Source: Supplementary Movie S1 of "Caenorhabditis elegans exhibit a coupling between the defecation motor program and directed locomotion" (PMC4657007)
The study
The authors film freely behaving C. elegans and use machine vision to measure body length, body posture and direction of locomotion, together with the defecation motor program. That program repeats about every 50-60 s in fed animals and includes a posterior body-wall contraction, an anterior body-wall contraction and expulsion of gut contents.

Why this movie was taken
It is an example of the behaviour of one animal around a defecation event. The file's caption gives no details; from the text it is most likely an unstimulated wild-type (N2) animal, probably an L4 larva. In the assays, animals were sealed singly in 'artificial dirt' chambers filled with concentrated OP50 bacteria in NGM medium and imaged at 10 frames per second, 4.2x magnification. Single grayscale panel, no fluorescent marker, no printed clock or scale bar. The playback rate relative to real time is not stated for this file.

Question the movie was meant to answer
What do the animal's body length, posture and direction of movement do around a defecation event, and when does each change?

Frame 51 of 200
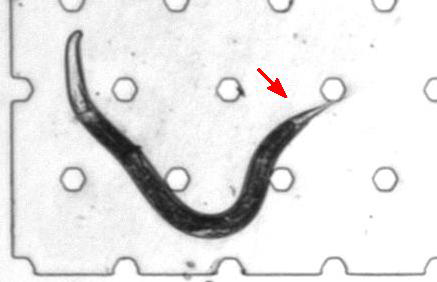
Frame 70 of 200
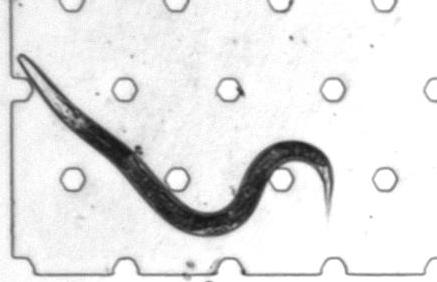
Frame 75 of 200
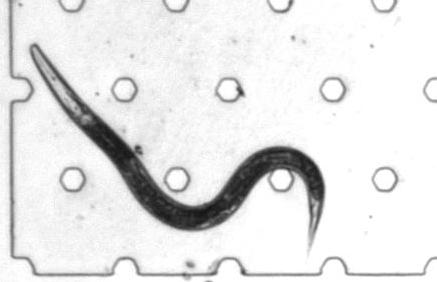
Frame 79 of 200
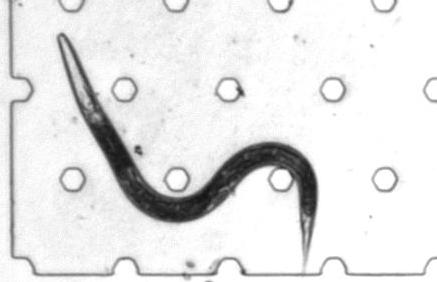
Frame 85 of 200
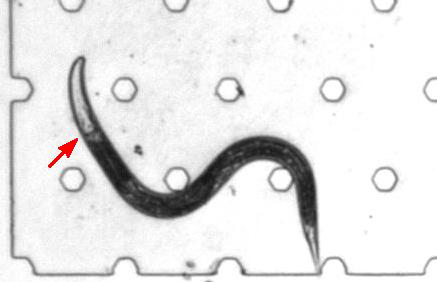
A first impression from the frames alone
The head comes very close to the wall just before the front withdraws: a competing nose-touch trigger. Seen: the straightened head swings outward until its tip lies beside the side wall and next to the wall bump, closest near 69-70. The front starts to withdraw at about 72-73. Actual contact is not resolved. Known: nose or anterior touch evokes reversals. Inference: wall contact could have triggered or strengthened the reversal, which weakens a purely defecation-linked reading. The tail bend is already visible by 63, before the closest approach, so touch does not easily explain the start of the tail bend. The earlier notes did not consider this.

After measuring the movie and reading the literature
Worm's nose briefly touches wall as reversal begins
In the one defecation cycle filmed, a worm's head and nose met the chamber wall just before it backed up, but its tail had very probably begun the bend that leads into backing before any contact, so touch is an unlikely starter though it could have helped.

What could not be tested comes first. There is one movie, one animal and one reversal. No cycle without wall contact is available, so the film cannot establish whether touch contributed.

What is seen is clear. During the posterior contraction the head, until then curled round a post, straightens and swings outward. Its flank comes to within 1.5 px of the wall bump at frames 65-67 and 69-73, and the nose meets the side wall at frame 71, slightly later than first reported. The front of the body then shifts tailward from 73-75. Contact does precede front withdrawal.

The tail probably started first. Over 18 ways of defining its bend, onset precedes nose contact in 18 and close flank contact in 17. The margin is modest: the lead over flank contact is about 0.5 s, and if a 6-px approach already counted as contact, the bend leads in only 8 of 18. The bend's front edge creeps headward from frames 60-65 and about doubles its pace after 71, which fits either an intrinsic reversal gathering speed or a boost from touch. I do not use the rear's early tailward motion, since it may be relaxation of the contraction.

Reversal followed 1 of 5 nose-contact bouts. The other four lay outside the phase when reversals are common, and the last was cut short, so they count for little.

The source paper gives the ordinary reading. In its averages the head straightens at the posterior contraction, the tail bends, and backward motion peaks about 2 s later in roughly half of cycles. This animal keeps that schedule, withdrawing about 2.2 s after the trough. Mutant inx-16 cycles without an anterior contraction lack the peak, which collisions would not explain. In the text, figures and legends examined I found no sorting by wall contact; Figs S1, S2, S6 and S7 were read as legends only.

The nearest independent test is a 2025 study on agar: spontaneous coupling, about 20% of cycles, survives loss of touch receptor neurons or mec-2, mec-4 and mec-6. That argues against a need for gentle body touch. It does not test nose touch for the spontaneous coupling, and head-on nose collisions are known to evoke reversals.

Judgement: contact confirmed; sole trigger unlikely (about 4%); a boost or permission by touch remains open (about 18%). The finding is a fair caveat about one illustrative movie, with known behaviour on both sides, and it does not overturn the population result.

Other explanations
1) Contact boosts, hastens or permits a reversal being prepared by the cycle (about 18%). For: flank contact from 65 and nose contact at 71 precede front withdrawal; wave progress rises from about 0.5 to 1 %/frame; nose collisions evoke reversals. Against: smooth acceleration is also expected without touch. Untested.
2) Contact is the sole trigger (about 4%). For: order of events at the front. Against: bend leads flank contact in 17 of 18 settings; 4 of 5 nose-contact bouts gave no reversal (wrong phase, so weak); a 0.1-0.3 s nose-to-withdrawal delay would be short (inference; no latency found).
3) Mechanical rebound from the bump (about 3%). For: the flank rests on it. Against: backing continues for many frames after the head has left it.
Measurement rival: the outlines overlap in projection without true contact, possible in a chamber with depth; this would weaken any touch account.

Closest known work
Nearest: PMC4657007 (opened), the source, which reports the same reversal and posture sequence but not the contact.
PMC12507281 (opened, passages): on agar plates, about 20% of untreated wild-type cycles are followed by backward movement within 5 s; this spontaneous coupling is not reduced by touch receptor neuron ablation and persists in mec-2, mec-4, mec-6 mutants. Differs: no posts or walls at the nose; nose-touch genes were reported only for the nicotine-enhanced coupling. The 20% versus about half in post chambers may come from scoring, stage or environment.
PMC3145979 (opened, passages): head-on nose collision evokes reversal through ASH/FLP; no defecation.
PMC2430527 (opened, passages): mec-4 and mec-10 mutants are slower among posts, so posts are sensed; no defecation.
PMC2729924 (abstract only): nose-touch reversal requires IP3 receptor signalling.
Left as new: only that wall contact coincides with the reversal in this illustrative movie, a caveat and not a biological finding.

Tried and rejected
My first statement that the tail bend began about a second before contact was too strong: the threshold scan gives about 0.5 s before flank contact, 1 of 18 settings puts onset after it, and only 8 of 18 precede a 6-px approach. Frame-to-frame patch flow locked to whole pixels; only 12-frame means were kept, and their only windows above 0.5 px/frame start at frames 69-89, so the measure finds the visible reversal and no other. Fixed-patch tracking failed after 74 through rotation. Straightened matching is good at the front (NCC 0.97-0.99) but unusable at 40-54% after 71 and at 84-96%. Early tailward motion of the rear was discounted as possible pBoc relaxation. No freeze or repeat was seen at 55-80; the jump near 176 coincides with the tail coming off a post.

